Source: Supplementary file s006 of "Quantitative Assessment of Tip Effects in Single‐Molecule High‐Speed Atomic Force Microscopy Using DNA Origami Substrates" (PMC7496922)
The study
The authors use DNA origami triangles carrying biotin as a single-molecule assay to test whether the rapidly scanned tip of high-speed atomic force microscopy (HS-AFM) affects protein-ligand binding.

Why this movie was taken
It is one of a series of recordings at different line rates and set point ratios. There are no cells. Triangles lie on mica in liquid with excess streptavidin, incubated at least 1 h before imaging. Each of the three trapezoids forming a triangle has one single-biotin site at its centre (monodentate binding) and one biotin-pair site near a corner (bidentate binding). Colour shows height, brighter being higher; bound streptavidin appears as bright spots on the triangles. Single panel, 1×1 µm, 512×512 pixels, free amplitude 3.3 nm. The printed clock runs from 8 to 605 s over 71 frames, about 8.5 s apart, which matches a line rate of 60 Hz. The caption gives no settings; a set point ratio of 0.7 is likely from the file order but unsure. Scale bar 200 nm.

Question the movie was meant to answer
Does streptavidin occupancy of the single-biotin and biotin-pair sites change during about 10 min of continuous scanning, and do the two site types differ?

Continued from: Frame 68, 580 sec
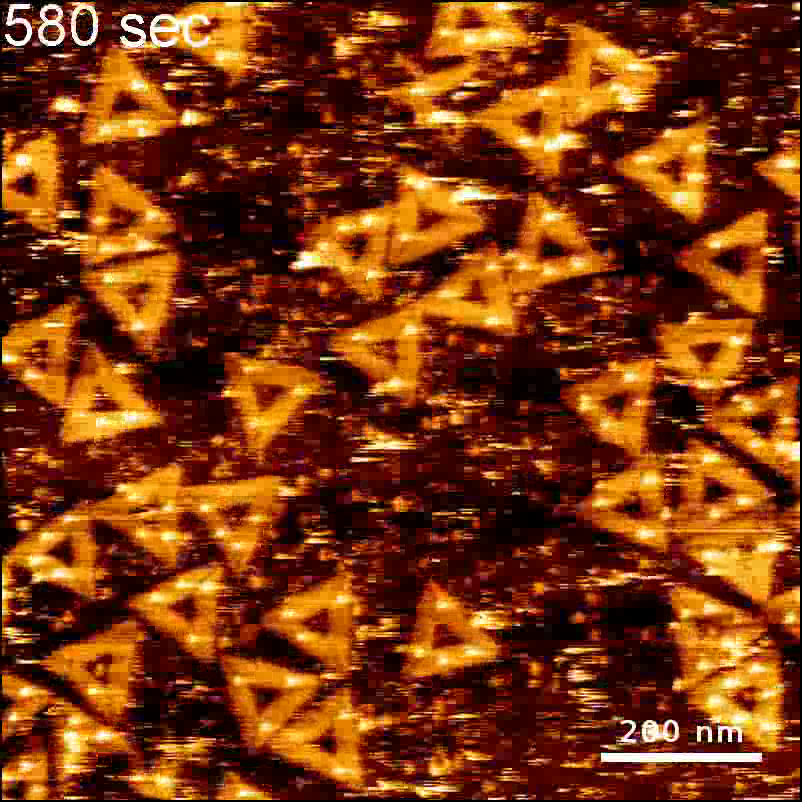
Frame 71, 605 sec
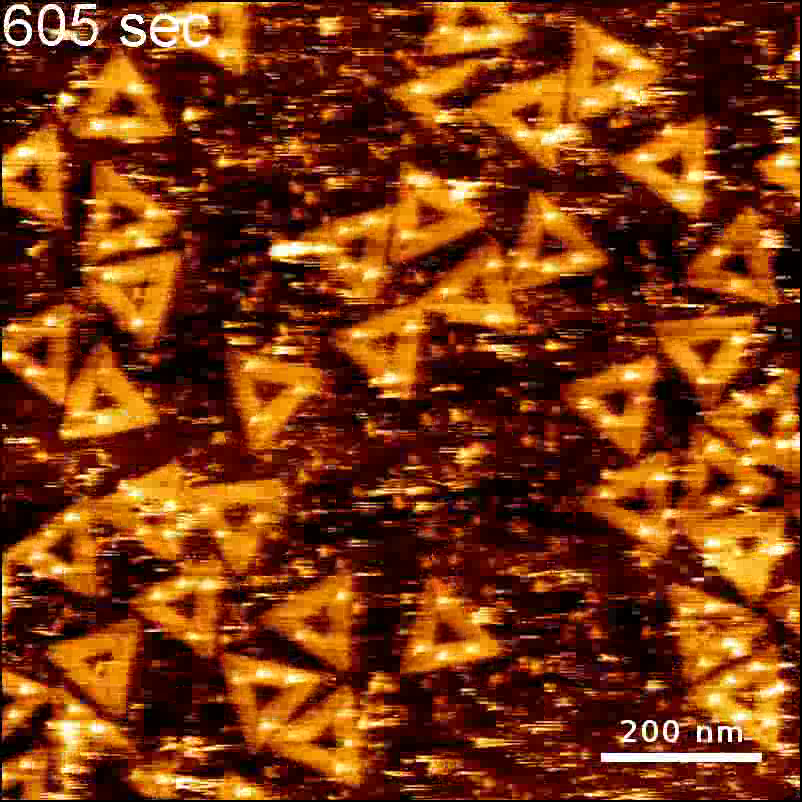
After about ten minutes of tapping, streptavidin remains on most biotin-pair sites but on few single-biotin sites of one set of triangles. Where pair sites lie counterclockwise of mid-arm, about 37 of 45 pairs and 8 of 45 singles are filled, and some of those few may be false spots. The mirror-image triangles hold about 25 of 42 of each type, so retention depends on bond number and probably on which face meets the tip.

On the isolated lower-centre triangle the base keeps its spots, including the recaptured single one, while the streaky mass beside its right arm swells at 588 s and shrinks by 605 s. That contrast fits anchored tetramers alongside loosely held protein.

At the right, the left-pointing triangle turns counterclockwise by roughly 15°, mostly by 588 s. The upper-left one turns slightly clockwise in the last scan, leaving behind the protein beside its right corner, which was therefore probably not bound to it. The aggregate on the central group stretches outward from the corner by 605 s but does not clearly release. At the lower right, a gap reappears between the merged triangles.

The lower-left triangle loses its last mid-arm spot in these scans and ends with none, though its opening is partly filled and few scans remain to confirm it.

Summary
Biotin on DNA origami triangles captures streptavidin from solution. The triangles are probably held to mica by cation bridges. At 8 s, 29 readable triangles carry protein at about 74 of 87 biotin-pair sites and 62 of 87 single-biotin sites. The two types are told apart by place: pairs near one end of each arm, singles mid-arm. Pairs lie counterclockwise of mid-arm in 15 triangles and clockwise in 14, so the DNA landed on either face.

On the counterclockwise set, single sites empty quickly, from 31 of 45 to about 11 by 102 s and 7 by 170 s, then stay near the level of false spots (decay time about 70 s). Pair sites drop only from 43 to about 37 of 45. The mirror set keeps both types with little net change. One triangle at the right goes from five spots at 59 s to its three pair spots by 187 s.

The DNA-mica contact also yields. Triangles turn by 10–35° and often back, carrying their spots. An aggregate leaves a triangle by 76 s and disperses by 102 s; another moves along a central triangle between 298 and 375 s, releases it by 417 s, and one joins a neighbour by 520 s.

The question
Yes, for the main point. Occupancy changes, and the site types differ: on one set of triangles single sites lose most of their streptavidin, mainly within about three minutes, while pair sites keep roughly 80%. Some singles refill late (460, 511 and about 560 s), so empty sites can still work, but recapture is slow. On the mirror set, neither type changes clearly: pairs 31 to about 25 and singles 31 to about 25 of 42.

This movie alone does not prove that the tip causes the loss. In another recording of the series, scanned about once every 51 s, single sites on similarly patterned triangles stay near 70% for ten minutes, which supports a scanning effect, though its other settings are not known here. In a related HS-AFM study, single-biotin sites lost about 40% occupancy and paired ones at most 10%, which its authors attributed to tip stress (PMC11475364).

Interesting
1. Single sites survive on mirror-image triangles but not on the others. On one face the protein may stick up toward the tip; on the other it may lie partly between DNA and mica, sheltered and easily recaptured. The difference is clear; the cause is a guess. A marker showing which face is up, and the same scoring at several forces, would test it.

2. Mirror-set single sites lose and regain spots throughout, whereas single sites on the other set are mostly lost once and seldom refill. Slow refilling could mean damaged or pulled-out biotin strands, or a tip that removes new arrivals before they settle. The late recaptures show that not every biotin is lost. Pausing the scan and then imaging again would separate these.

3. Triangles turn and turn back in different directions at the same time, perhaps moving between favoured sets of cation bridges. The reversals are clear. Varying divalent cation concentration and tapping force would separate bridge strength from tip pushing.

